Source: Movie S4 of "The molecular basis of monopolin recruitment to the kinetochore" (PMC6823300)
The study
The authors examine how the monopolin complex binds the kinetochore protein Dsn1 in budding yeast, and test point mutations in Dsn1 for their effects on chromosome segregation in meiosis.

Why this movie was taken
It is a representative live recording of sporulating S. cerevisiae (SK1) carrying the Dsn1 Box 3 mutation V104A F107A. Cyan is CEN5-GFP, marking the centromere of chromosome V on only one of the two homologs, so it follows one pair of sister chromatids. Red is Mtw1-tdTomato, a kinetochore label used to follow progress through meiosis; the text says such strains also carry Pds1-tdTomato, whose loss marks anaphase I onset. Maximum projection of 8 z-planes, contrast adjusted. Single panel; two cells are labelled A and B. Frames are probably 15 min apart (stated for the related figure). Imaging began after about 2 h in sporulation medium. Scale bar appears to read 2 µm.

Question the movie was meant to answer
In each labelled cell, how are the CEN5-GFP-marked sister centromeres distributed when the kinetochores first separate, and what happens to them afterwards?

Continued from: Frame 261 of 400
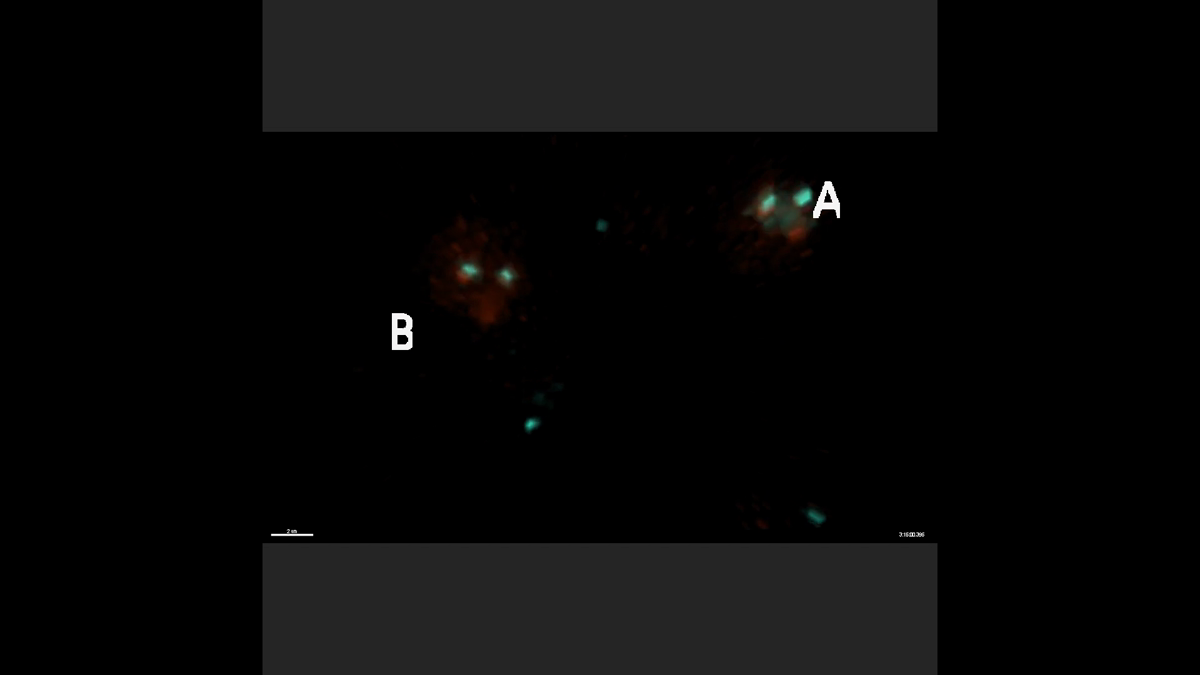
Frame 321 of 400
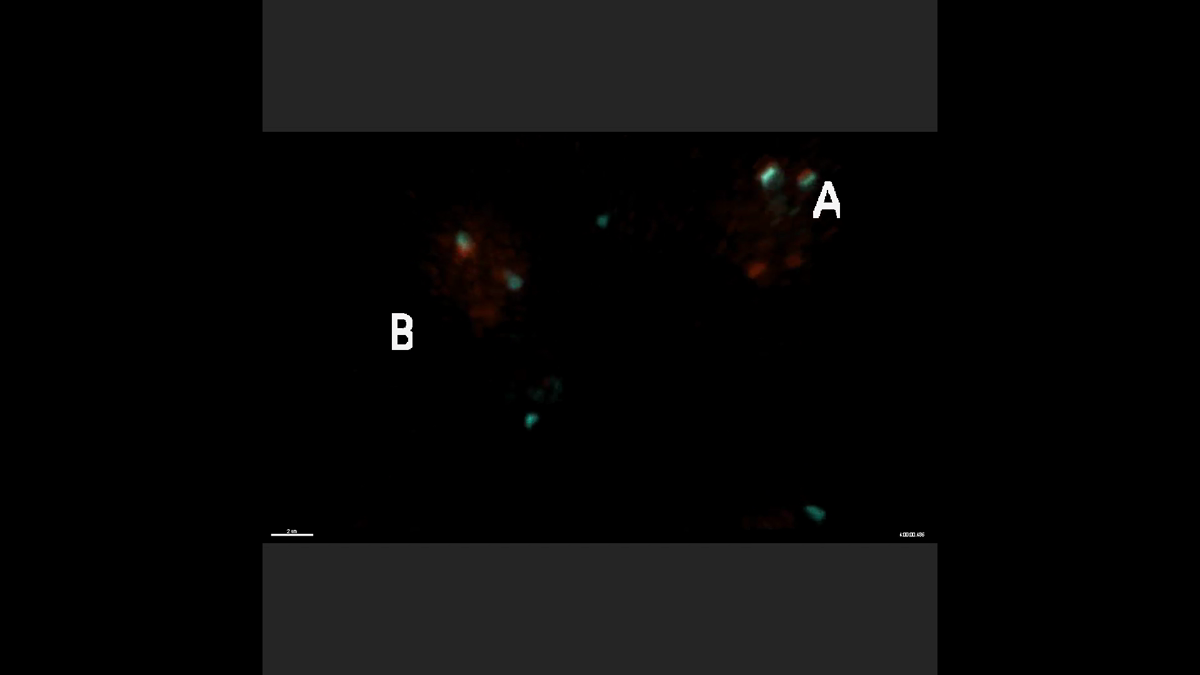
Cell A has probably completed its second division, sending its chromosomes into four sets, of which only two inherit tagged sisters. By 240 minutes four Mtw1 positions are visible: two carry CEN5 foci about 1.9 µm apart, and two without CEN5 lie about 4 µm away. The faint GFP background around the foci, probably unbound nucleoplasmic reporter, envelops both sisters until 225 minutes, then tightens mainly around one. That fits budding yeast, which keeps one continuous nucleus until late meiosis II.

The sisters first narrowed to about 1 µm at 210 and 225 minutes without merging, probably as the nucleus stayed compact between divisions, before parting again. Two tagged sets out of four would follow whether sisters split at anaphase I or II. The order is more telling: a distinct second division, about 75 minutes after the sisters first reached opposite clusters, marks that earlier separation as anaphase I.

Cell B's sisters spread from about 1.8 to 3.4 µm by 225 minutes and hold, as expected of separate nuclei. Its CEN5-free Mtw1 patch persists, faintly.

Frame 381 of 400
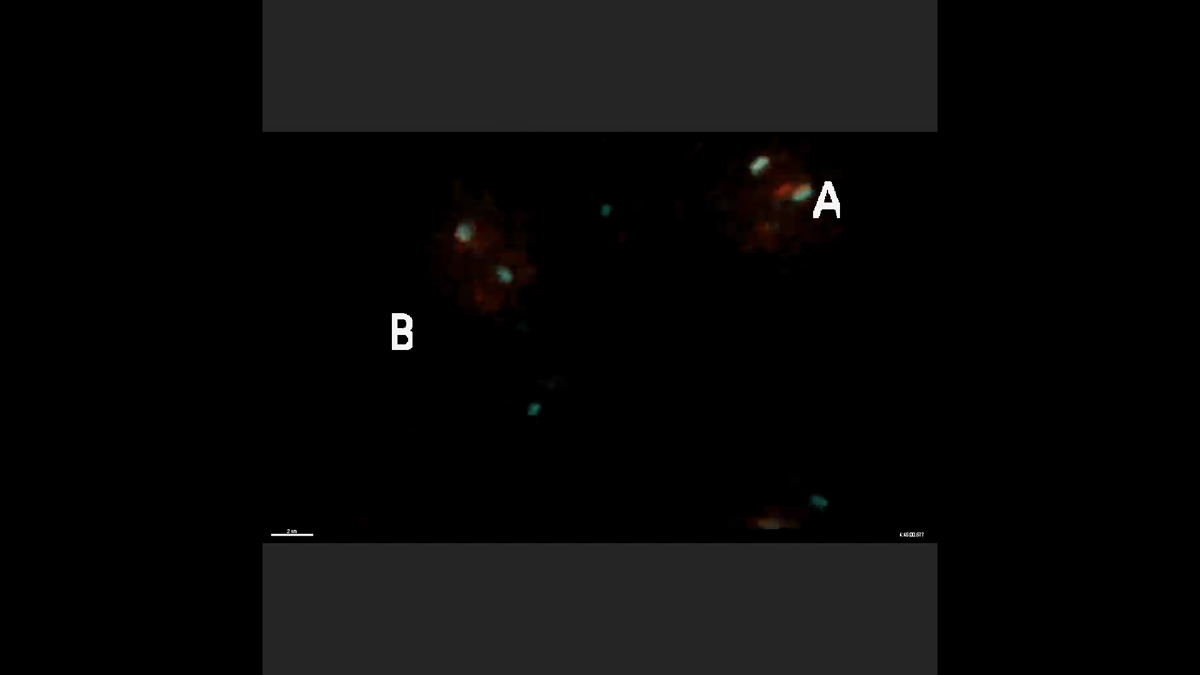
Both cells now look finished with segregation: the tagged sister centromeres stay in separate chromosome sets, with no sign of recoil.

Cell A's sisters widen from about 1.9 µm to 2.1 µm at 255 minutes and 2.6 µm at 270, then sit near 2.5 µm at 285, each with Mtw1. The two CEN5-free sets swing in from about 4 µm away. One now lies beside a tagged sister, and the other is a dimmer patch at the far side of the cluster. With meiosis II spindles probably disassembled, the four nuclei can shift and pack together, as happens when prospore membranes enclose them, though no membranes or spores are visible here. Because the sets have changed neighbours, their present pairing cannot reveal which division split the sisters.

Cell B's sisters remain about 2.8 to 3 µm apart, with slight drift. Its CEN5-free Mtw1 signal is now barely distinct from the cell-wide haze, so its two untagged sets can no longer be told apart. Haze this late and this broad may not be Pds1, which makes a cell-wide haze a weaker guide to stage than a nuclear one.

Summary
In meiosis I, monopolin binds Dsn1 and fuses sister kinetochores so that both travel to one pole. Protected pericentromeric cohesin then holds the sisters until meiosis II. This movie follows one CEN5 sister pair per cell carrying Dsn1 V104A F107A.

Cell B starts with two joined Mtw1 patches and forms two clusters nearly 4 µm apart at 15 minutes, with both sisters beside one. The sisters split at about 60 minutes, reach about 3 µm by 75, and never rejoin. Four Mtw1 positions, two tagged, can be made out at 105 minutes.

Cell A's CEN5 appears as two foci at 15 minutes and a focus and bar at 30, then as one signal from 45, while a nuclear haze, probably Pds1, persists. These early shapes hold more light than one sister pair should give, so they are probably a moving pair recorded more than once. At 150 minutes the haze collapses, Mtw1 forms two clusters and the sisters part, one going to each cluster by 165 (about 3.3 µm). They close to about 1 µm at 210 to 225 minutes, as the nucleus becomes compact again, then part. Four Mtw1 positions at 240 minutes suggest a completed second division. From then until 285 minutes, sisters in both cells stay apart.

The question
In cell A, the sisters probably split at the first kinetochore separation (frame 201) and sit at opposite Mtw1 clusters by 165 minutes. They later approach without merging and, after a distinct second division, end in different chromosome sets (frames 321 and 381).

In cell B, the sisters probably stay together at the first separation (frame 21), then split at 60 to 75 minutes (frame 101) and remain apart. B's call rests on its two clusters at 15 minutes, a fall in Mtw1/Pds1 signal, and a CEN5-free Mtw1 patch at 45 and 60 minutes. It is less certain than A's because the second cluster is lost at 30 minutes. The authors' caption for this movie agrees: A is scored as sending sisters to opposite poles in anaphase I, B as co-segregating them. The 15-minute sampling and projection limit both readings.

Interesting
1. Cell A's CEN5 looks doubled or drawn out before the haze falls. Rapid chromosome movement during the z-stack is the likelier cause, because the signal exceeds that of one pair and a same-pole cell in a sibling recording shows similar doubles. Sisters briefly pulled to opposite poles remain possible, since the foci are nearly saturated. Confidence is moderate. Unsaturated single-plane imaging every second, with and without actin or microtubule depolymerisation, would test it.

2. A's sisters reach 3.3 µm in anaphase I, beyond the roughly 2 µm that protected cohesin is reported to allow (PMC6547162), then close to about 1 µm without merging. A may have lost pericentromeric cohesion as well as mono-orientation, with the closing due to spindle disassembly. Confidence is low with one cell. Three-dimensional distances with labelled Rec8 and spindle poles would help.

3. Kinetochores first separate at about 150 minutes in A but perhaps 15 in B. B already had two Mtw1 patches at the start, so the cells may simply be out of step; faulty attachments holding the spindle checkpoint on in A is another possibility. Confidence is low with two cells. Timing from prophase exit to Pds1 loss in many mutant and wild-type cells, with and without Mad2, would separate these.

